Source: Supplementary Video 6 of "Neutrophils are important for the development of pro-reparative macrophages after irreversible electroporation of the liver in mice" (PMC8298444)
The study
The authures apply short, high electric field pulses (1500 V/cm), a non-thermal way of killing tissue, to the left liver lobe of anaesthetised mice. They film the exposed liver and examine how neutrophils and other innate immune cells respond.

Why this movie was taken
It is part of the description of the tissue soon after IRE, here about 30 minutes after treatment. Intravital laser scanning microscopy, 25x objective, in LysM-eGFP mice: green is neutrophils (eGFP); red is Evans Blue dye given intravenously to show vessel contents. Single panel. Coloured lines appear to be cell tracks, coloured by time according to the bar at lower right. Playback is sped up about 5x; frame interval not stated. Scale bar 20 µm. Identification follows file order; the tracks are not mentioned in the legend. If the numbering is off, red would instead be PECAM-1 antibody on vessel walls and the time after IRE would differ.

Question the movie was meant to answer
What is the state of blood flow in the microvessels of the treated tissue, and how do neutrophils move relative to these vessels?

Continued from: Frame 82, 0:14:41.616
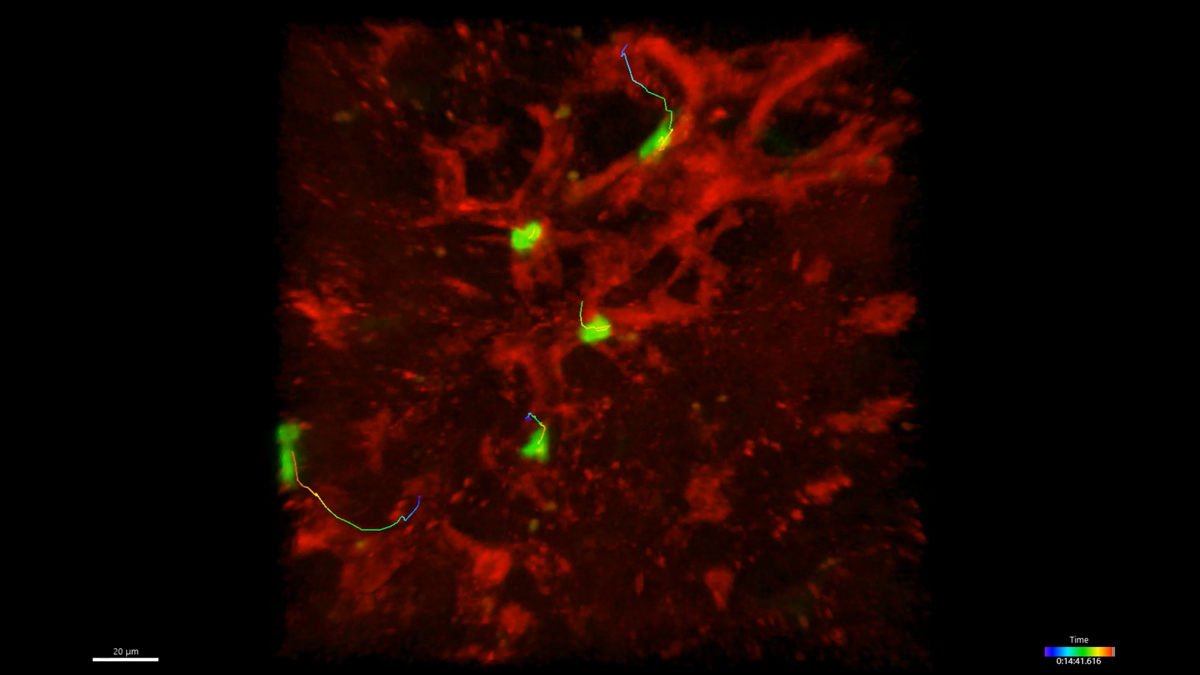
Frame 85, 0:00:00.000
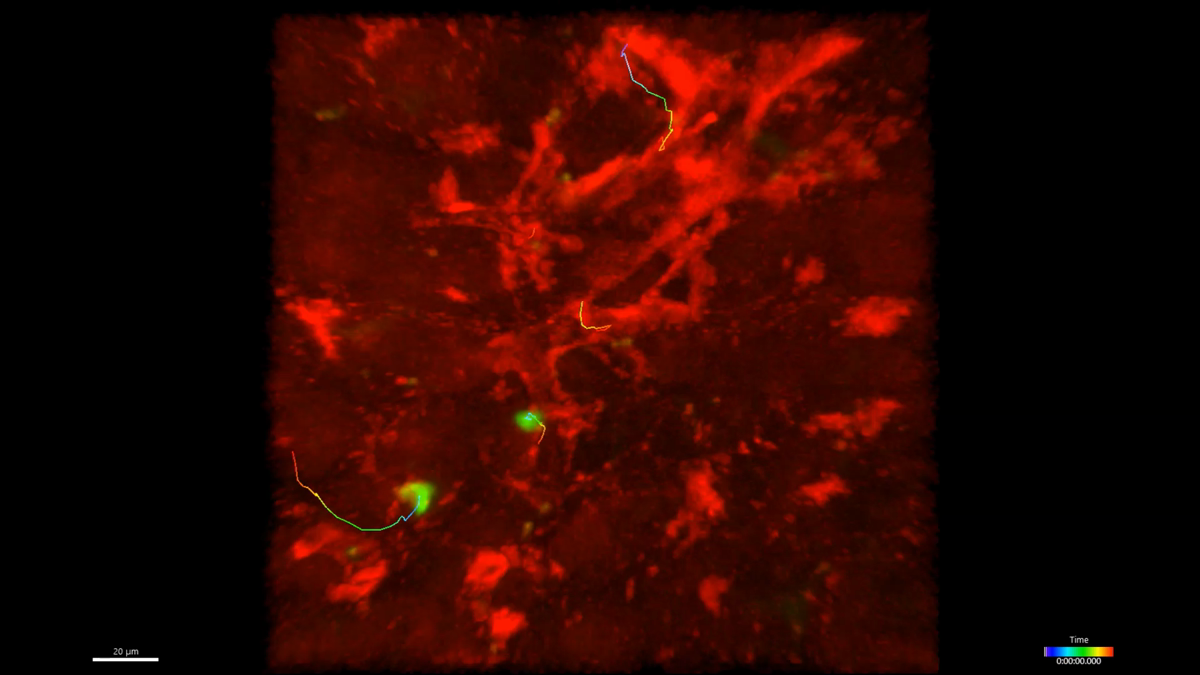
The clock has returned to zero, so the recording has restarted. The apparent loss of three neutrophils and brightening of Evans Blue are not tissue responses, but the two ends can now be compared directly.

Over nearly 15 minutes, the treated tissue goes from two bright neutrophils to five. The irregular cell ends roughly 40 µm from its start, while the initially rounded one ends less than 10 µm away. This spread, with pauses and turns, fits individual crawling better than a shared current. The tissue as a whole drifts by only about 2 µm, so the long migrations are real.

The main Evans Blue branches persist, but by the end both channels and isolated patches have lost about 25–30% of their signal, and some channels look broader and smoother. Untreated liver recorded in the same study fades too, so bleaching best explains the dimming. The change in channel shape needs another cause, such as slow redistribution of dye or a small depth drift. Neutrophils clearly move, while flow in these vessels is not measured.

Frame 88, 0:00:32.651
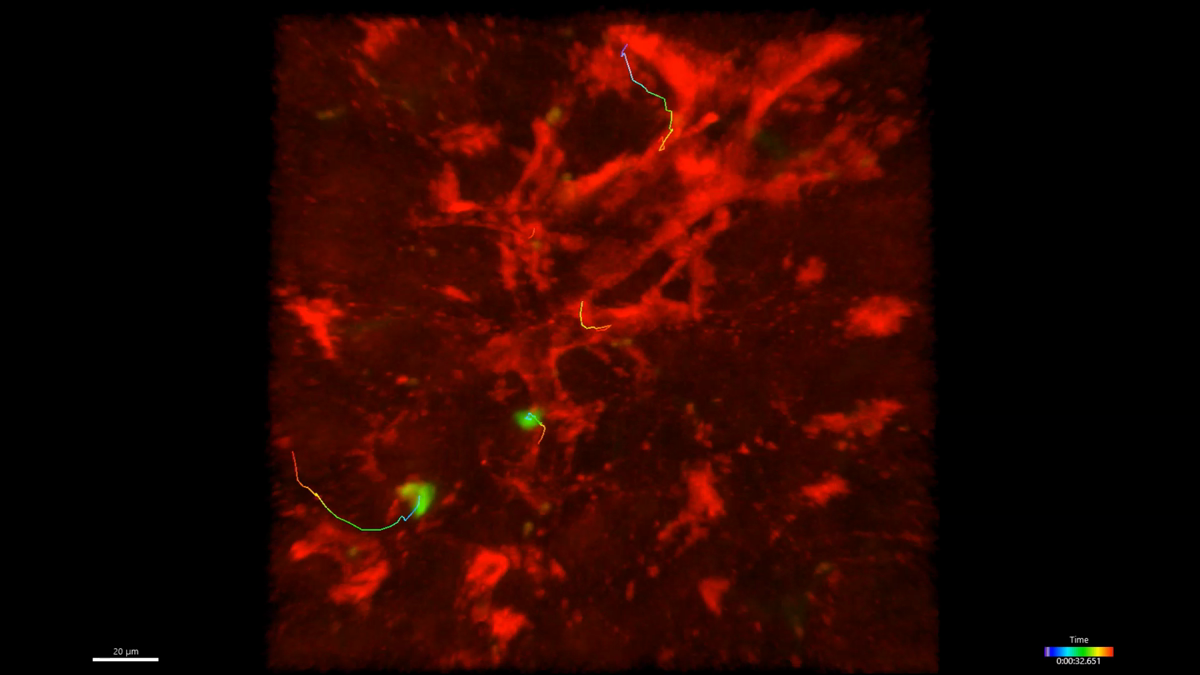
Both neutrophils are still arrested at the start of their recorded behaviour. This replays the first 33-second interval, so it is not independent evidence of a second pause. Each cell shifts by less than about 1 µm, close to the drift of the tissue around them, so even these small displacements need not be active movement. Their later crawling shows that both cells are viable and can move, so this is a temporary hold, probably through adhesion or confinement, rather than paralysis by the electric pulses.

The Evans Blue channels and patches keep their places, and some look more distinct only because the haze around them fades by about an eighth. The haze then continues to fall smoothly and levels off within minutes, the course expected of photobleaching or fading of loosely held dye rather than plasma refilling these vessels. Flow remains unresolved.

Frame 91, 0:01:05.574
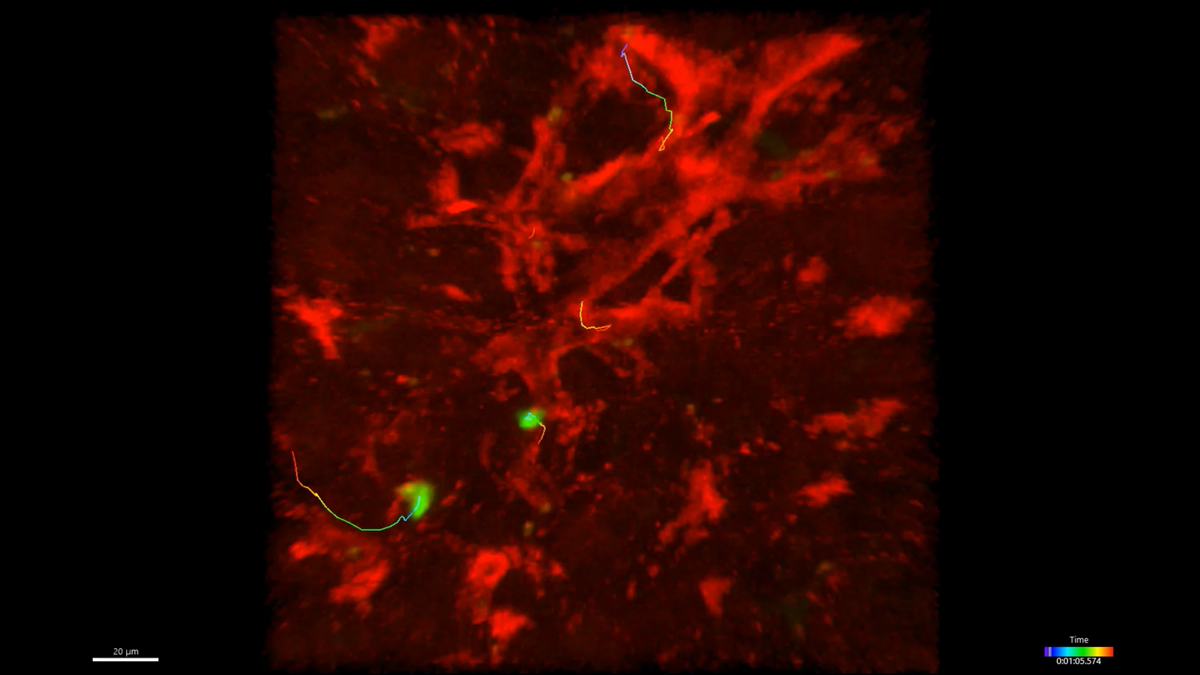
Both neutrophils remain arrested through the second 33-second step. This is the same interval as before, so it adds no independent evidence. The rounded cell tightens slightly and the irregular cell keeps its curved body, with displacements of about 1 µm or less, similar to the drift of the tissue landmarks. One side of the irregular neutrophil overlaps Evans Blue signal, so it may be lodged against a small plasma pocket, although the projection could be stacking separate depths.

As the haze fades further, one branch of the network shows two bright edges with a core only about half as bright. Plasma around a column of packed red cells would look like this, as would a label on the vessel wall, so the pattern bears on both sinusoidal congestion and the identity of the label. The dimly dyed patch near the irregular cell's future path does not change its connections. Stagnant plasma and steady flow remain equally possible.

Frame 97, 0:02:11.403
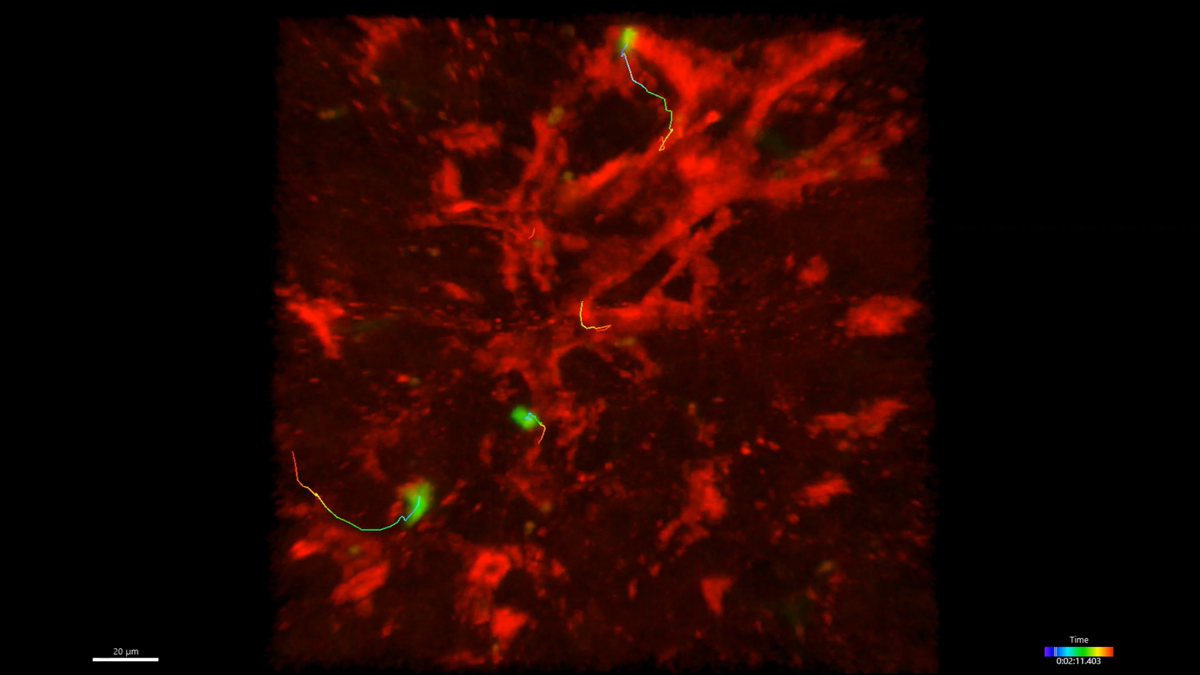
A third neutrophil enters the treated tissue and stays, the same arrival described on the first pass, so it adds no new evidence of recruitment. It is dim at its first clear appearance, about 33 seconds in, then brighter and longer by 2:11. That stepwise emergence and its later crawling fit active entry from outside the volume better than a sudden drop from flowing blood. Its LysM-eGFP overlaps the end of an Evans Blue channel, but the projection cannot tell lumen from adjacent tissue.

The formerly rounded neutrophil does move: it shifts about 2 µm, mostly in the first 33 seconds, while weak LysM-eGFP cells nearby stay within about half a micrometre, so active probing is likely. The irregular cell slims without leaving its place.

The Evans Blue layout is unchanged, which does not separate stagnant plasma from steady flow.

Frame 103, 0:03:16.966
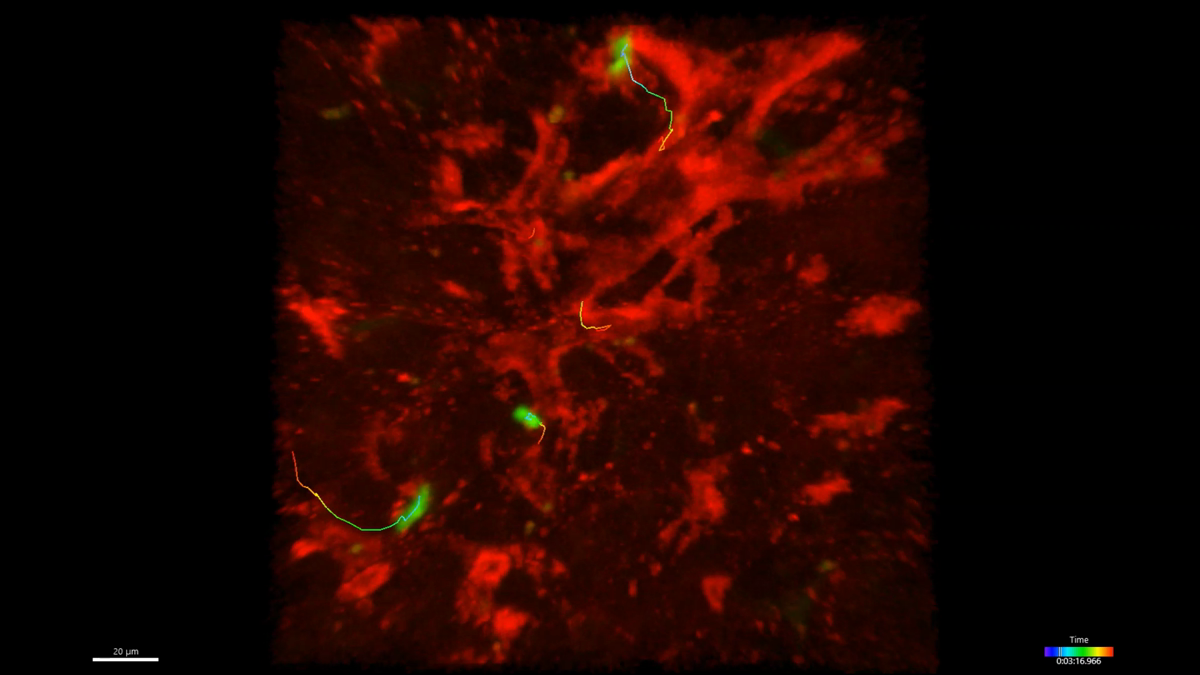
The third neutrophil is probing the treated tissue, not yet committed to entering it. In the first 33 seconds its body becomes broader and dimmer; in the second, LysM-eGFP concentrates in a brighter front, leaving the cell's centre about 5 µm further in. Weak LysM-eGFP cells nearby stay within about half a micrometre, so this is active movement, probably actin-driven spreading, although part of the change could be a rise through depth.

The irregular neutrophil slims mostly in the first step, and the side that overlapped Evans Blue largely disappears while the dye beside it stays in place. It is probably withdrawing from the small dye pocket it seemed lodged against, while its other end reaches toward its later path. The rounded neutrophil shifts back only about 1 µm.

The Evans Blue layout does not change, and this replay adds no new evidence about flow.

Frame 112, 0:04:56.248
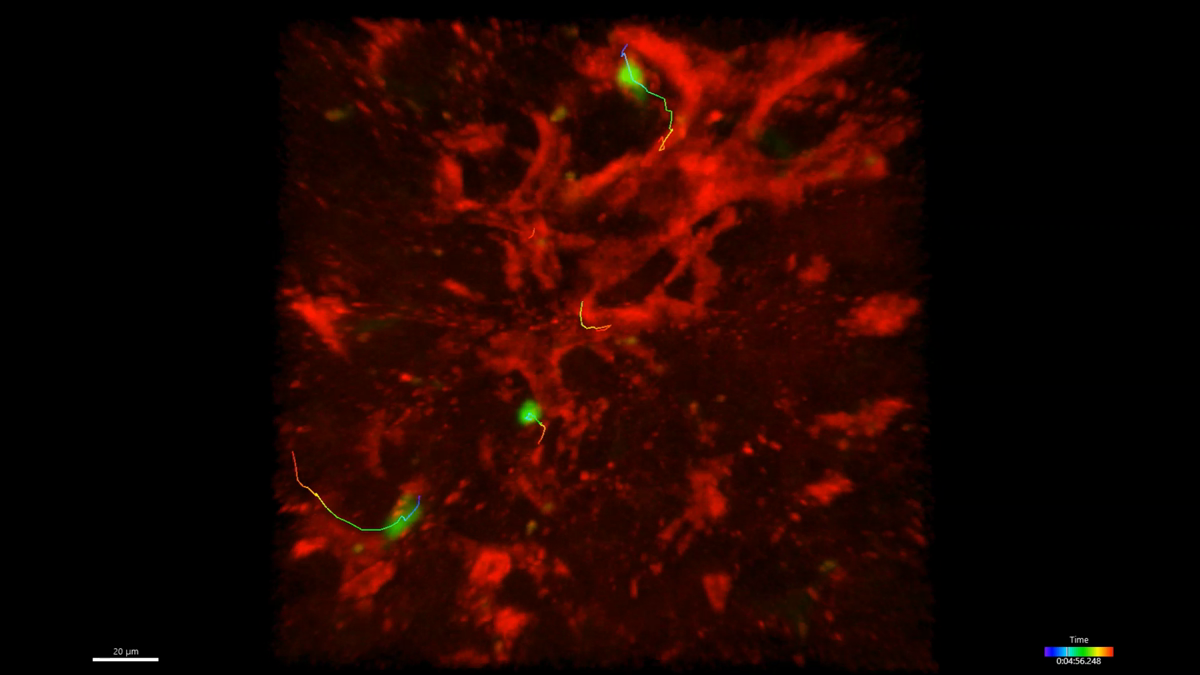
The third neutrophil now commits to entering the treated tissue. It first gathers into a compact body near the field's edge, extends inward over the next 33 seconds, then fills that extension as a broad, rounded body about 7 µm further in than at the start. Weak LysM-eGFP cells shift by less than 1 µm, so this is active crawling, probably actin protrusion followed by rear contraction. It is the same advance seen on the first pass, not new evidence.

The irregular neutrophil moves 4–5 µm, mostly in the first step. The Evans Blue pocket it had been lodged against stays where it was, now exposed behind the cell, which supports withdrawal from a fixed pocket; the body meanwhile overlaps a second small group of dye fragments. The rounded neutrophil pulls in its protrusion within about 2 µm, still uncommitted.

Some central Evans Blue channels dim slightly, but the layout does not change; flow itself remains unmeasured.

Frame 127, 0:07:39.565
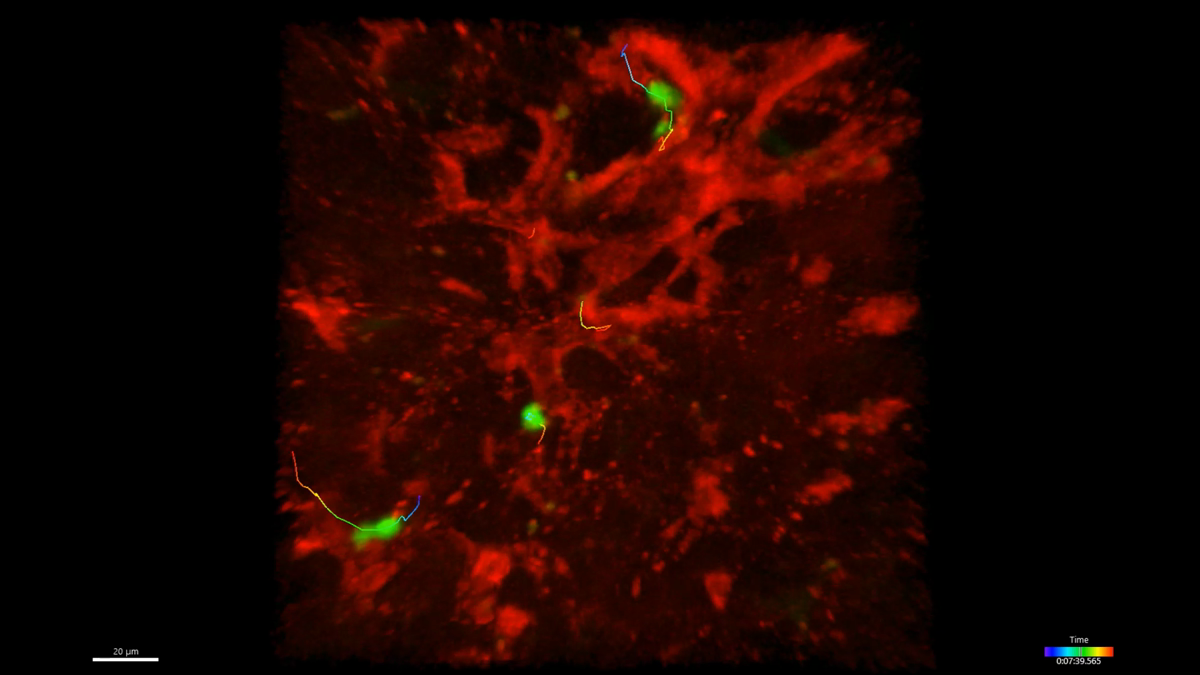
The third and the irregular neutrophils alternate holding with bursts of crawling, as on the first pass, so this is a closer reading, not a second example. The irregular cell reshapes in place until about 6:02, then accelerates, covering 3–4 µm in the last 33 seconds as its body stretches, probably as rear adhesions release. The Evans Blue fragments it leaves behind stay distinct and in place, as a fixed plasma pocket would, rather than dye carried on the cell.

The third neutrophil creeps forward, then makes its largest advance after a separate LysM-eGFP lobe appears ahead. The lobe itself creeps about 4 µm onward while the body follows by 6 µm. An advancing front would behave this way, but no eGFP joins the two, so neither a continuous bridge nor a squeeze through a constriction is shown.

The rounded neutrophil extends toward its later path for about 33 seconds, then retracts. The main Evans Blue layout holds; flow remains unmeasured.

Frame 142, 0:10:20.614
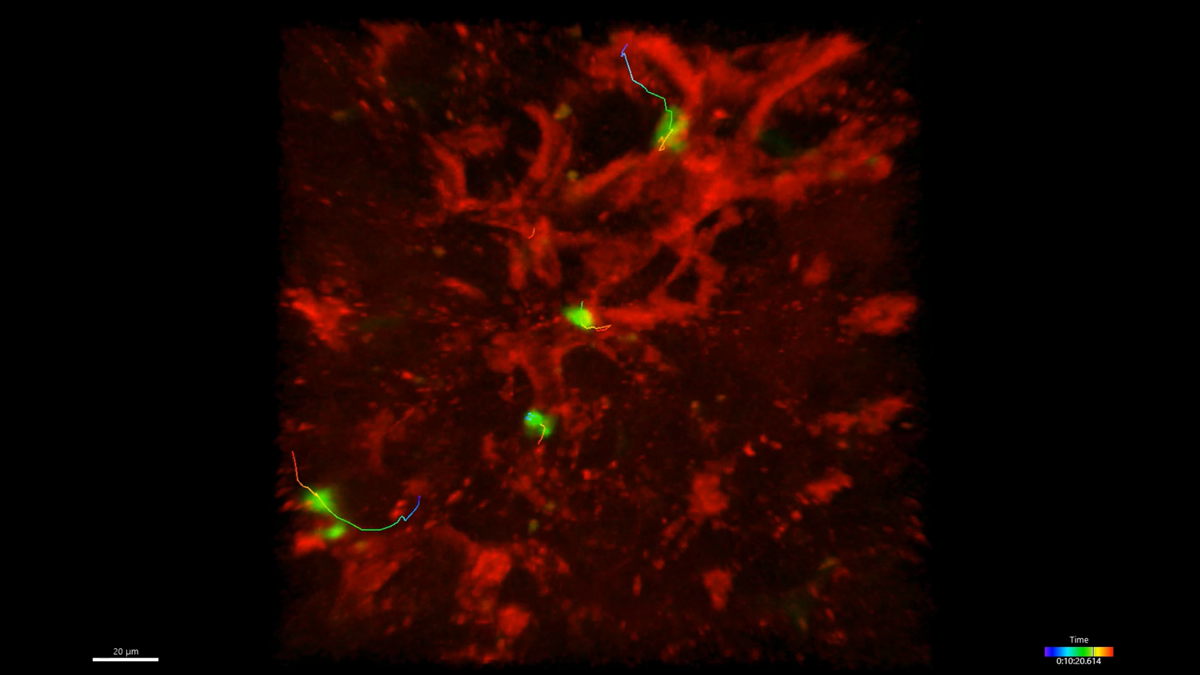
The irregular neutrophil makes the fastest move here, again the same events as on the first pass. It covers about 6 µm in the first 33 seconds, swings its front into a new direction at about 8:44, then splits its LysM-eGFP between a growing front lobe and a shrinking rear lobe that hardly moves, probably a tail held by adhesions. The front is now about 20 µm further along. Its route follows the rim of a dimly dyed arch roughly twice as bright as the haze, so it may be using a faint vessel. Dye fragments remain where the cell started, which favours a fixed plasma pocket.

The third neutrophil's separate lobe and body merge into one elongated cell by 8:12, then gather about 11 µm ahead, so the lobe was very likely its front. The fourth emerges as a small spot and enlarges before shifting about 6 µm across the end of the dye-filled channel. From 9:49 a weak LysM-eGFP signal builds in another dyed limb, probably a deeper neutrophil approaching. The rounded cell holds a protrusion for two minutes while its body barely follows.

The main Evans Blue layout persists; flow remains unmeasured.

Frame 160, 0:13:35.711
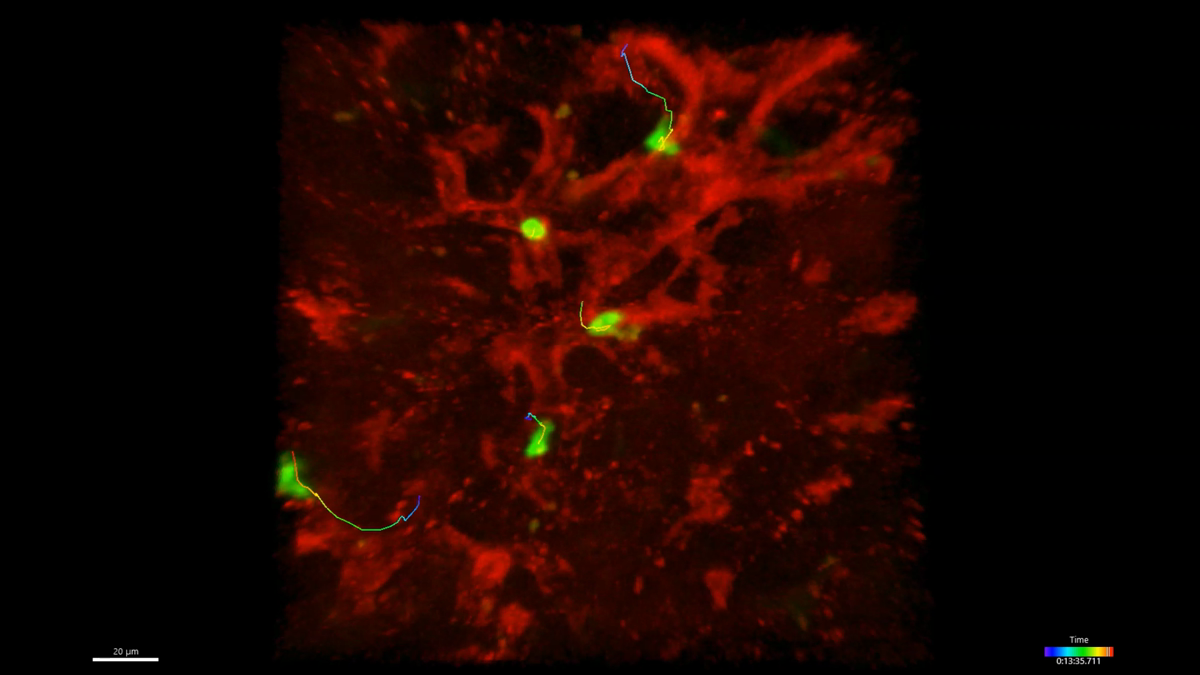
The fifth neutrophil is rising into view at a branch of the dye-filled network, the same event as on the first pass. Its weak, spread LysM-eGFP occupies the limb below the branch at 10:53; a small spot at the branch is present by 11:25, bright at 11:58, little changed at 12:30, then grows to a round cell 7–8 µm across without leaving its spot, as the limb signal fades. That halting transfer suggests a cell working up from below, along or beside the limb or through the vessel wall.

The fourth neutrophil first rounds up and turns. Its thin, dim extension appears by 12:30 on the side toward which the body then moves, so it was probably a front later abandoned; this weakens the trailing-end alternative. The formerly rounded cell branches, releases its old anchor point and stretches into two lobes along its later path, as expected for front adhesion before rear release. The irregular cell loses its rear lobe by 10:53, then again sends LysM-eGFP ahead before its body reaches the field's edge.

A short segment near the fifth cell comes close to the main trunk in brightness, making two dyed branches look joined. Dye entry and a small depth change both remain possible; flow remains unmeasured.

